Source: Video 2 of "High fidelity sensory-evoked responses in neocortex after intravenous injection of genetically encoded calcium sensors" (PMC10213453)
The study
The authors inject C57BL/6J mice intravenously (retro-orbital sinus) with AAV-PHP.eB-Synapsin-jGCaMP7s, a virus that crosses the blood-brain barrier, and weeks to months later image neurons in the primary visual cortex (V1) of the anaesthetised mice through a cranial window, testing whether this delivery route suits calcium imaging.

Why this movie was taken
It shows raw two-photon frames from V1 in vivo, 16 weeks after injection. Left panel: jGCaMP7s fluorescence in grayscale (a calcium sensor, brighter when calcium rises), field 500 × 500 µm. Right panel: the frame-locked visual stimulus shown to the mouse, plain gray for blank or a drifting grating; it is not tissue. There are 25 frames of 1.14 s each: 10 blank, 5 with grating, 10 blank. The legend says layer 2/3 but cites a figure whose panels are labelled layer 4, so the layer is uncertain.

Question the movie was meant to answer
Does the fluorescence of labelled neurons change in relation to the visual stimulus, in which cells, and where within the cells is the sensor seen?

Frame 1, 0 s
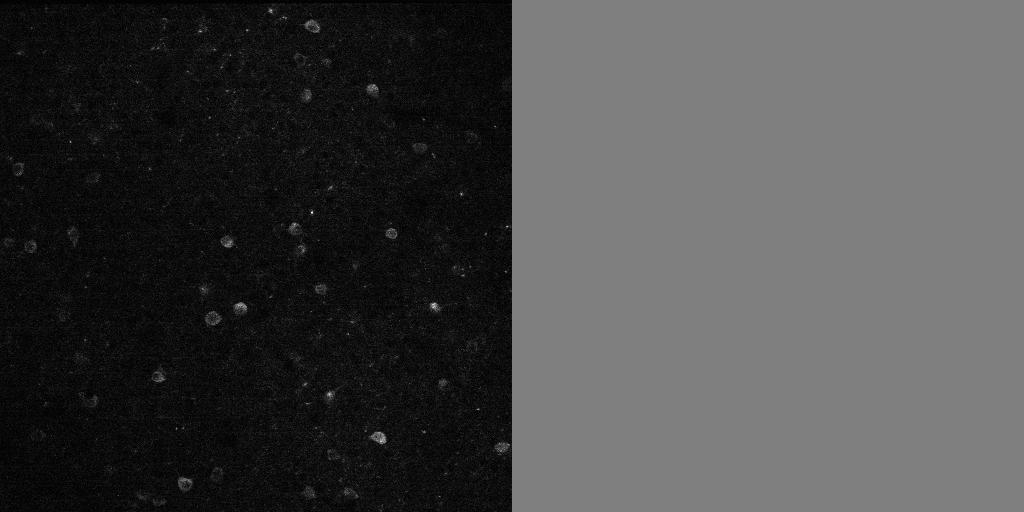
This is a network of neurons in the visual cortex of a living, anaesthetised mouse, seen on a blank screen before this movie's grating. The virus entered from the blood, and the synapsin promoter restricts jGCaMP7s largely to neurons, both excitatory and inhibitory, so the sensor alone does not tell the types apart. Retinal signals reach V1 through the thalamus. From other work, many V1 neurons fire to edges of a preferred orientation or drift direction; each spike opens voltage-gated calcium channels, and calcium binding brightens the sensor. The grating will test which of these cells are driven.

A few dozen cell bodies, roughly 10 to 15 µm across, show modest, unequal fluorescence. Several are rings around a darker centre, as expected when the sensor fills the cytoplasm but stays out of the nucleus, a sign of healthy expression 16 weeks after injection; a few look more filled, which could reflect the optical plane grazing the cell or some nuclear sensor. Small bright points between them are probably dendrites or axons cut in cross-section. One frame cannot separate high resting calcium from high expression, nor show whether the cells are at rest or still settling after earlier activity, and dark areas may hold unlabelled neurons or quiet, dim ones.

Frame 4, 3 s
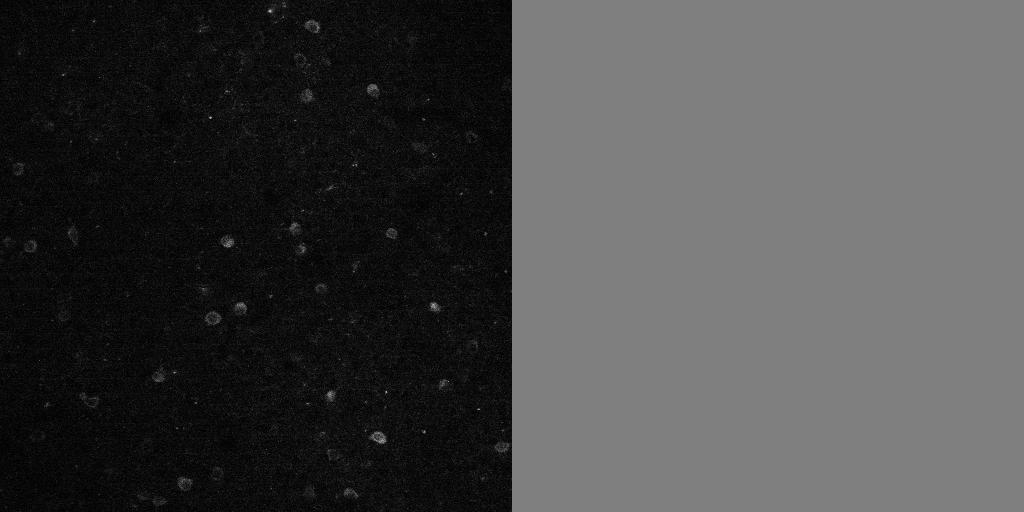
Part of the network is still settling, with no new firing visible in the cell bodies. Over about 3 s of blank screen, several somata dim in place: the upper-right member of the central pair, the right-of-centre, top, bottom and lower-right-edge neurons each lose about a quarter to a third of their jGCaMP7s signal above the surrounding tissue. Other cells, including the ring-shaped one above the central pair, hold steady. Bleaching should dim all cells alike, so this selective, slow fading is more probably calcium left from earlier activity, perhaps an earlier stimulus outside this clip, being cleared while the slow sensor releases it.

No soma shows a sustained rise. Sparse spikes could hide in the noise, and anaesthesia probably helps keep spontaneous firing low. Dark centres persist in several somata, supporting nuclear exclusion.

Not all the small points can be read as neurites. Some persist, including a short streak that is probably a process in the plane, but the brightest, above the centre of the field, vanishes by the next frame and may be noise or a brief local signal.

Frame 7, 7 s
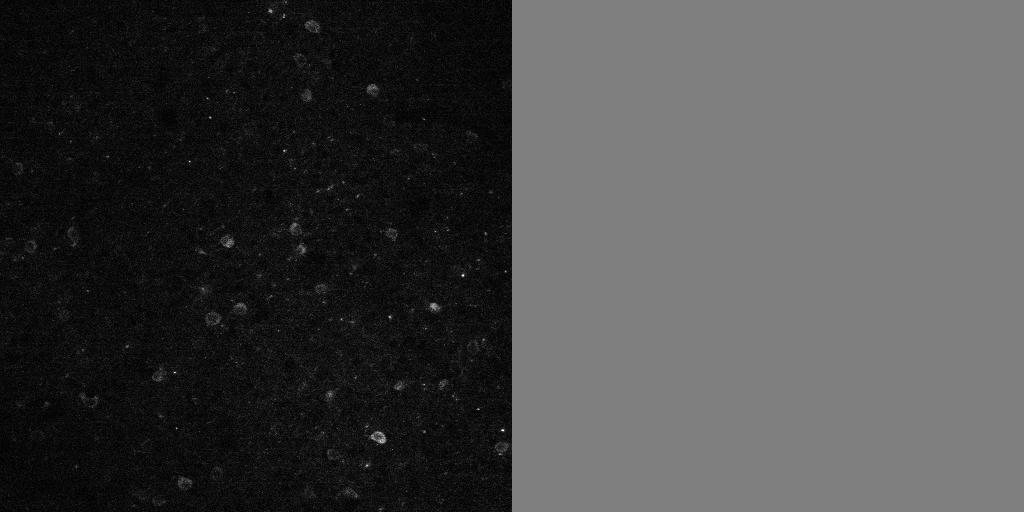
The network probably becomes active on its own here, since the screen is still blank gray. The haze between somata begins to brighten partway down the field at 6 s and is brighter across the whole field at 7 s, by up to about a quarter in the middle. Many small points and short streaks stand out with it, while most cell bodies barely change. These are probably dendrites and axons carrying calcium signals. From other work, spontaneous activity of V1 neurons is more correlated under anaesthesia (PMC4338011), and neuropil fluctuates together over at least 200 µm (PMC5519560).

At 7 s one neuron that had been too dim to see stands out in the lower right of the field, just left of a steadily labelled cell. Its appearance within one frame fits a short burst of spikes letting calcium into a low-baseline cell. The brightest ring-shaped neuron below it also glows more strongly at 7 s.

A slight shift in focal depth could reveal new structures, but it should not brighten the mean haze everywhere, and most somata hold their position and shape. The blank-screen baseline is therefore probably not silent, and a rise during the grating will need to exceed it.

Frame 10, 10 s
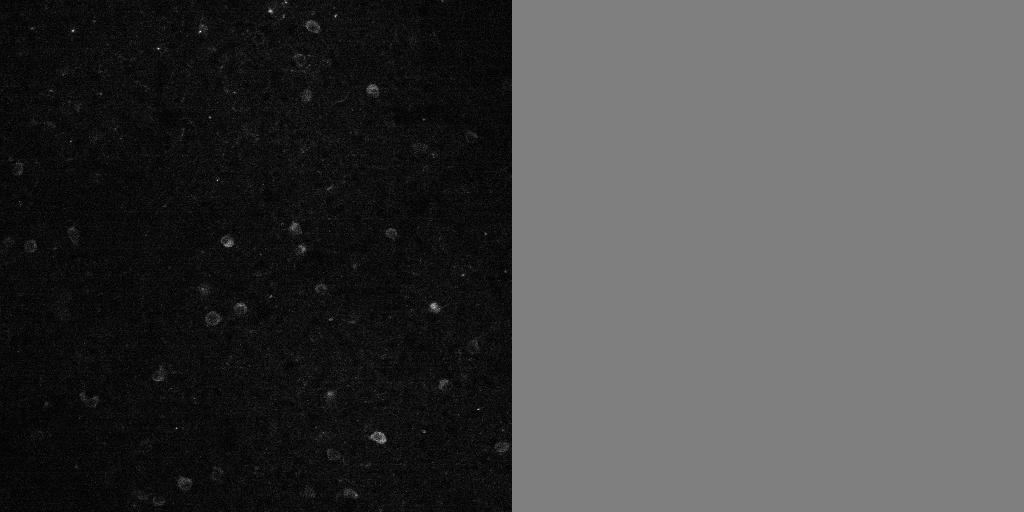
The network falls back from the event at 7 s and then shows a weaker one, so its resting state is a low, fluctuating activity. The neuron that had appeared keeps about a third of its signal at 8 s and is gone by 10 s, a decline that brief firing and a slow sensor could produce. Most fine points in the centre and right fade with it, and the haze drops to near its earlier level.

At 9 s the haze lifts again by about a fifth at the bottom of the field. At 10 s it is slightly raised at the top, where a few points shine among the upper-left cells, and then falls to rest toward the bottom. If lines are scanned from top to bottom, the bottom of one frame and the top of the next are neighbours in time, so this is one swell lasting about a second. A field-wide swell fits a spontaneous network event better than tissue movement, although depth shift, perhaps from breathing, may still move single points in and out of view.

The labelled somata barely change and many keep dark nuclei. This is the last blank frame, so a convincing visual response should appear in somata already in view and last several frames.

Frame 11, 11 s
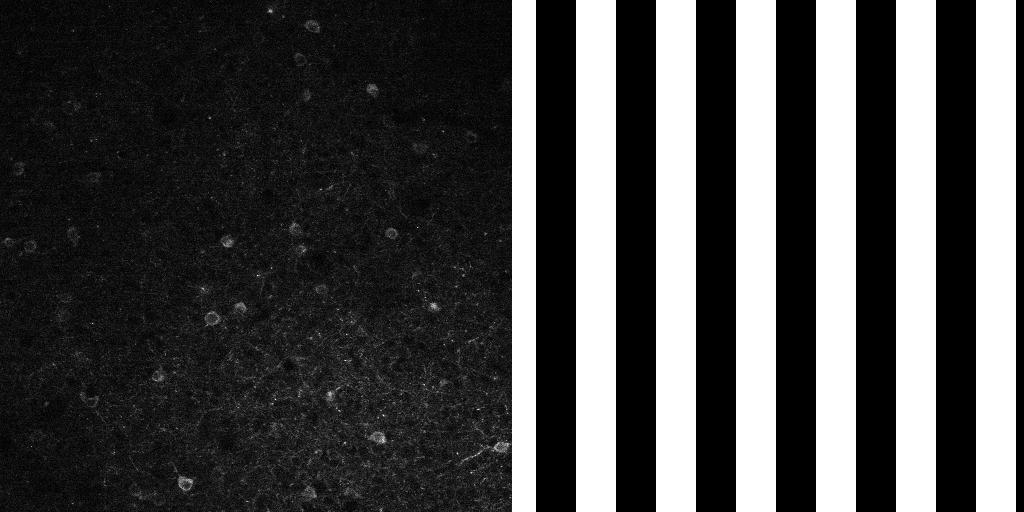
The cortex begins to respond as the grating appears, and the onset is caught within this one frame. The neuropil, the mesh of dendrites and axons between somata, is at rest in the top strip of the field, then its jGCaMP7s signal climbs steadily downward to about twice the resting level near the bottom. If lines are scanned from top to bottom, this gradient is mostly time: signal starts to rise roughly 0.2 s into the frame and keeps building. Incoming thalamic and local cortical axons are probably driving calcium into their boutons and the dendrites they contact; the sensor cannot separate these sources.

Two somata join strongly, the ring-shaped neuron near the bottom, left of centre, and one at the lower right edge with a neurite reaching leftward, probably a dendrite. Both keep darker centres, so the sensor is in cytoplasm and processes. Weaker rises begin in the central pair, the right-of-centre cell, and others in the lower field. Somata in the upper field do not yet change, as expected if they were sampled before the response reached them, so they cannot be called unresponsive.

A depth shift would not produce so smooth a gradient, but persistence in single cells is the next test.

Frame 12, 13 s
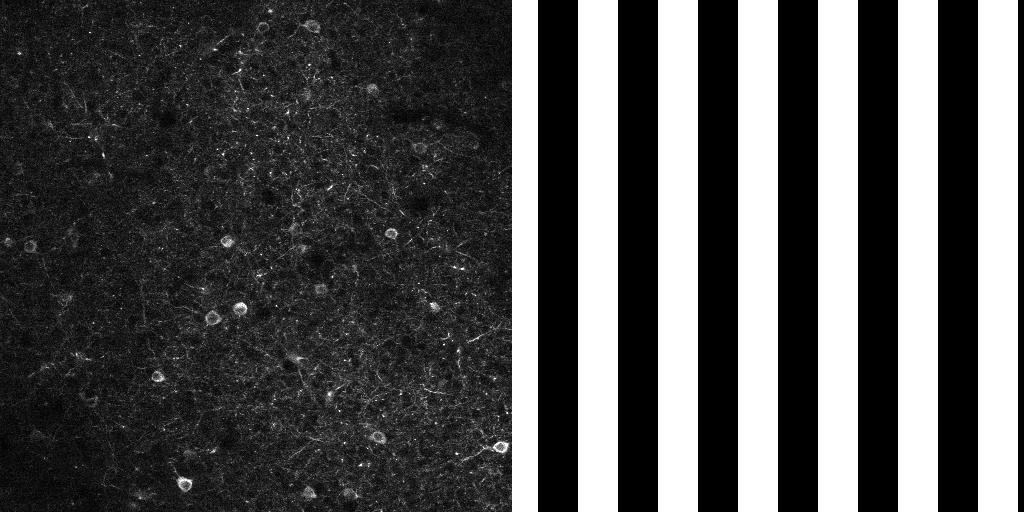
The grating is now driving the local network across the whole field. In its second frame the upper neuropil, just above rest a frame ago, has jumped to nearly the level of the lower field, and points and short processes stand out there; the left margin and upper right corner stay dimmer. This fits the scan-timing explanation, because the upper field is simply sampled later in the response this time.

Many cell bodies respond, to different degrees. The bottom and lower-right-edge neurons nearly double their signal above the surrounding tissue again. The upper-right member of the central pair rises strongly and its neighbour more modestly, while the right-of-centre cell, the rings above and below-left of the pair, and the cell between the pair and the right-of-centre neuron also brighten. Such gradation fits the intermixed preferences known in mouse V1, where neighbours are only weakly alike (PMC4974656), but one grating cannot show tuning, and unequal delays would look the same.

Some quiet somata seem to disappear because the neuropil around them has caught up. A faint ring emerging near the top suggests a small depth shift as well. Round dark gaps of soma size are probably unlabelled or quiet cell bodies, or vessels in cross-section.

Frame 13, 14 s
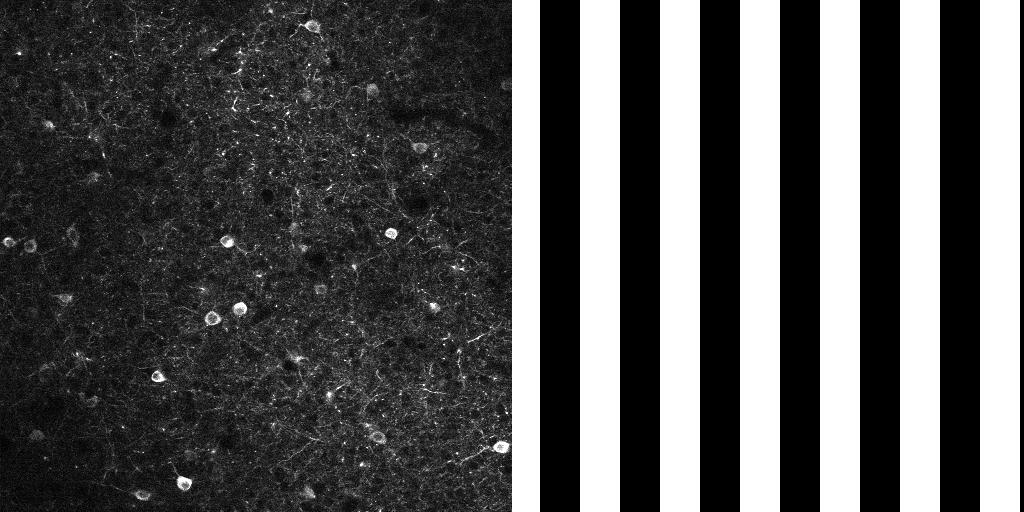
The response grows in both compartments, and fastest in the cell bodies. In the third grating frame, the somata driven earlier brighten further, including the right-of-centre cell and the rings above and below-left of the central pair. The top neuron, a cell at the left edge and one in the upper right roughly double their signal. Calcium is probably accumulating as spikes recur faster than jGCaMP7s decays. The neuropil also rises, by about a fifth in the upper centre and somewhat less below, so input to the network has not levelled off.

The lower-left member of the central pair now rises strongly, so its earlier contrast with its neighbour was at least partly a delay, not clear evidence of different preferences.

Depth shift remains a contributor: a faint soma near the bottom left emerges and the faint ring near the top fades. Some bright somata now look filled, but the brightest parts reach the ceiling of the recording, which can hide a dark nucleus and blunt further rises. Many somata brighten in place, which favours a genuine calcium response. A dark, elongated gap in the upper-right neuropil is probably a blood vessel.

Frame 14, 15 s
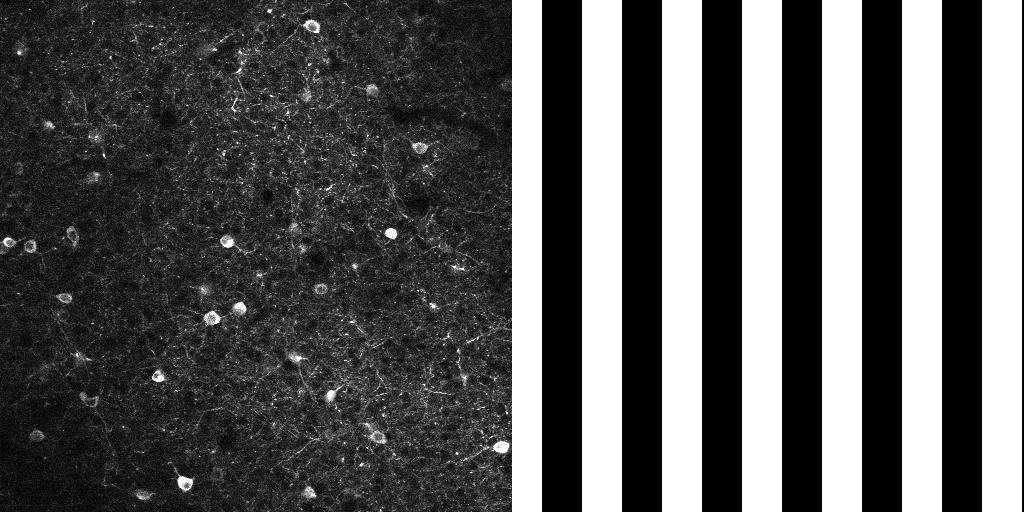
The response to the grating strengthens in cell bodies and reaches more of them, while the neuropil is still rising but only by about 5 to 8%. In the fourth grating frame the central pair, the top neuron and the upper-right cell climb further, and others now brighten clearly: several along the left margin, one near the bottom, and one in the lower centre-right with a short process, probably a dendrite. Calcium is probably still building up in cells driven weakly or late, whereas input to the network is approaching a plateau. Fine points and short processes in the upper centre stay bright, so no loss of input is visible yet.

Depth shift remains an alternative for some cells, since a soma at lower left sharpens into a ring. The group of left-hand cells brightening together could be partly focal. The soma right of centre has lost its dark nucleus, but much of it is at the recording ceiling, so this does not show nuclear sensor.

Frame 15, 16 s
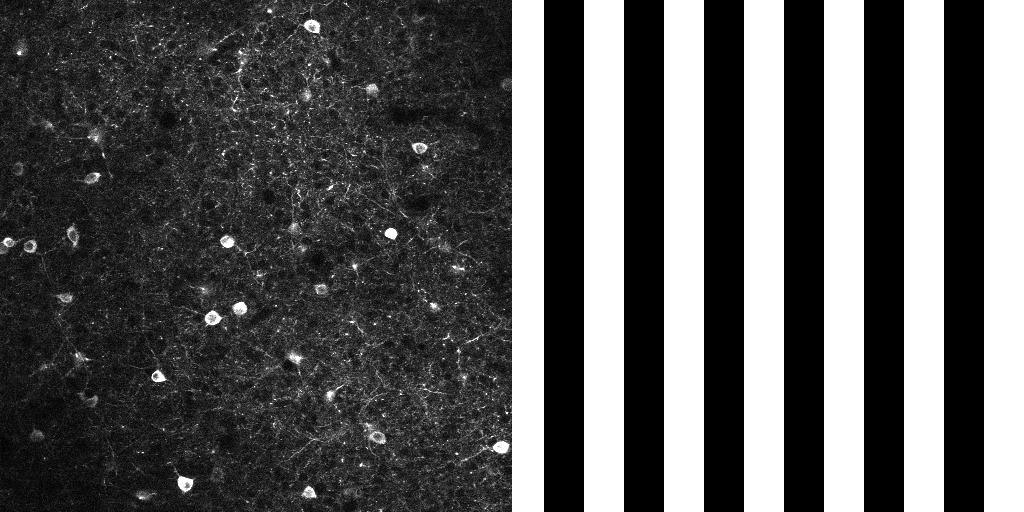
The neuropil reaches a plateau while the cell bodies keep gaining calcium. In the fifth and last grating frame, the haze and fine processes rise by only a few percent in the upper field and ease by about 5% in the lower field, so network input is roughly steady, with perhaps a first hint of adaptation. The central pair, the top neuron, the upper-right cell and several left-hand cells brighten further; the right-of-centre and lower-right-edge neurons stay near the recording ceiling, where more rise would be hidden. These cells are probably still spiking, and slow jGCaMP7s decay lets each spike add to the last.

The left-hand cells do not behave as one responding group: one in the upper left sharpens into a ring with a dark nucleus, while two lower rings fade or blur. The lower centre-right soma also dims. This mixture supports my suspicion that depth shift contributed to some of the brightening at 15 s. The stable somata are better evidence of visual drive, and their decay after the grating ends will test this.

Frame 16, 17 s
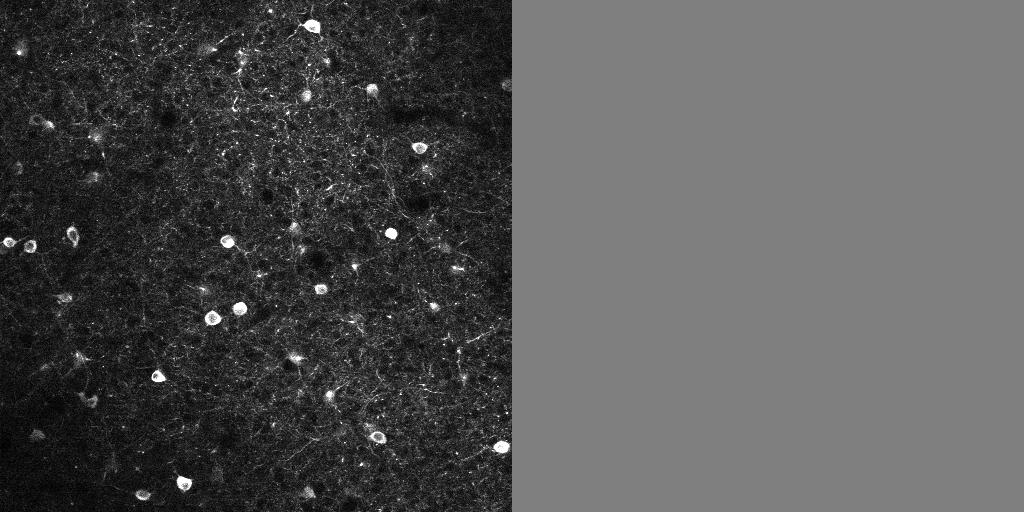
The response outlasts the grating: in this first blank frame nearly all the calcium signal is still there. The neuropil is unchanged over the upper two thirds of the field and falls, by up to about 9%, only in the lowest third. If lines are scanned from the top, the lower field was sampled longest after offset, so the decline begins several tenths of a second after the grating ends.

The central pair, the right-of-centre cell, and the top, bottom and lower-right-edge neurons keep their jGCaMP7s signal. One frame is too short for the sensor to decay much, so this fits stored calcium signal and does not show continued firing.

Several somata brighten further, including the ring-shaped ones between the central pair and the right-of-centre cell and at lower right, and two in the upper field right of and below the top neuron. Late spikes or an offset response are possible. However, one bottom soma fades sharply as another sharpens, and the upper-left ring that sharpened at 16 s blurs again, so depth shift still contributes.

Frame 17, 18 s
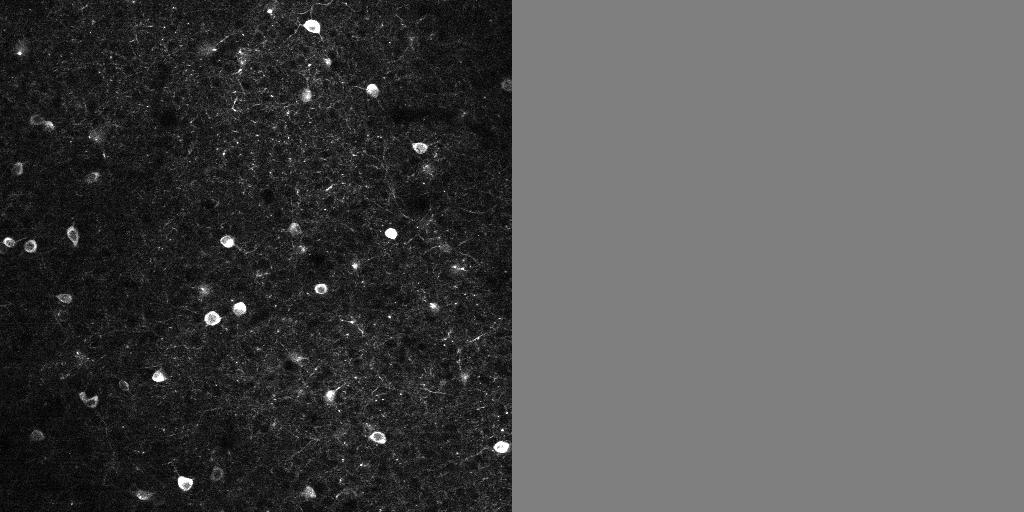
Synaptic and dendritic activity now falls steeply after the grating, across the whole field. The neuropil loses about a third of its rise above rest within one frame, in the upper centre as much as elsewhere, while a few short processes persist. The upper field, still at its plateau at 17 s, dims one scan later than the bottom, supporting the scan-timing explanation. Reduced input and rapid calcium clearance from boutons and thin dendrites probably account for much of it.

Most strongly driven somata, including the central pair, the right-of-centre cell and those at the top and bottom, stay bright. Their larger volume probably clears calcium more slowly, and jGCaMP7s adds its own delay; continued firing cannot be excluded. The cell above the pair and several left-hand cells begin to dim. By contrast, the lower-right ring and the cell right of the top neuron rise again, so their response is late.

The cell between the central pair and the right-of-centre neuron shows a clearer dark nucleus, supporting cytoplasmic sensor. It holds the brightness it gained at 17 s, so that gain was probably a real calcium rise. Depth shift also contributes elsewhere: several left-hand somata sharpen into rings, two faint rings emerge in the lower left, and a bottom soma blurs.

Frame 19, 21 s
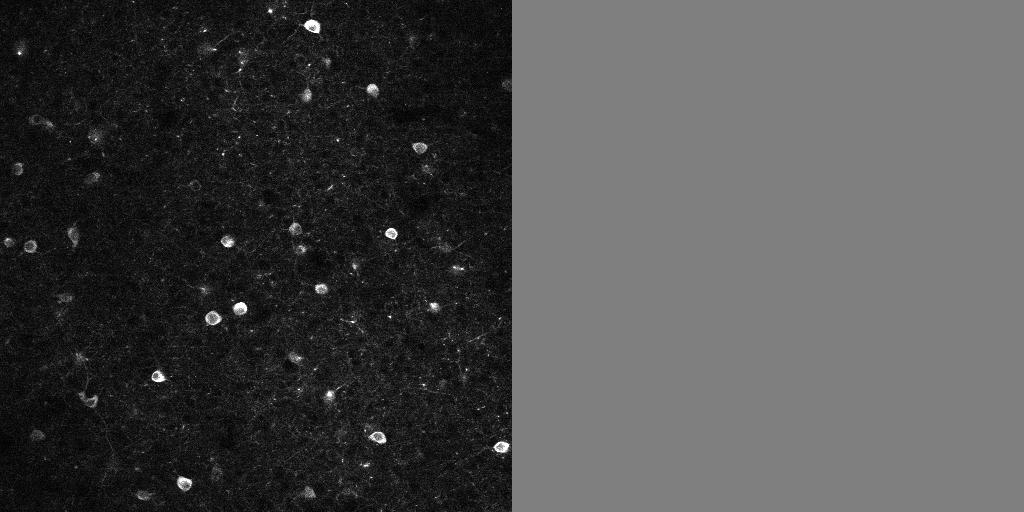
The cortex is returning toward rest in two stages, with the neuropil ahead of the cell bodies. By 21 s the haze has lost about 60% of its rise but is still nearly twice its resting level. It fades at 19 and 21 s in the upper centre as well as the lower right, as expected when input falls and thin processes clear calcium quickly.

Many driven somata now dim in place, including the lower-left member of the central pair, the cell above that pair, the bottom neuron and one in the upper right, and the left-edge cells fall fastest. This decay after the grating supports a real calcium response. The top neuron, the upper-right member of the pair and the lower-right ring hold their signal, perhaps because they reached higher calcium, hold more sensor or still fire; in the brightest of them, clipping at the recording ceiling may hide an early fall.

The right-of-centre soma regains a darker centre as it dims, supporting cytoplasmic sensor and suggesting that strong signal or a changed plane hid it. Focus still shifts: a faint ring emerges left of the upper centre and left-hand rings blur.

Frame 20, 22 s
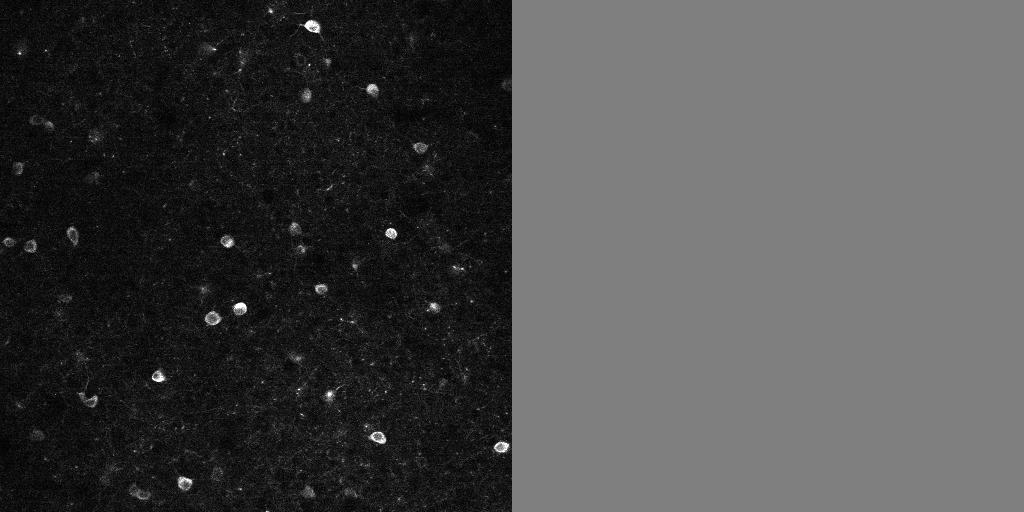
The cell bodies are now clearing calcium, joining the decline that the neuropil began earlier. The lower-left member of the central pair, the cell above that pair, the bottom neuron and the upper-right soma continue to dim in place. The cell between the pair and the right-of-centre neuron, the right-of-centre cell, the upper-right pair member and the lower-right-edge neuron weaken too. Pumps and exchangers are probably removing calcium as firing eases, with slow jGCaMP7s unbinding stretching the decay over several frames. The neuropil thins further, to about a quarter of its rise, least in the lowest part of the field, and a few short processes persist.

Decay remains uneven: the lower-right ring, a late riser, does not yet fall and the top neuron falls only slightly, while the upper-right member of the central pair keeps more signal than its neighbour.

The right-of-centre soma looks filled again without brightening, which favours a changed plane over strong signal hiding its nucleus. Focus also shifts elsewhere: one left-hand ring sharpens while two cells above it fade, and the faint ring left of the upper centre disappears.

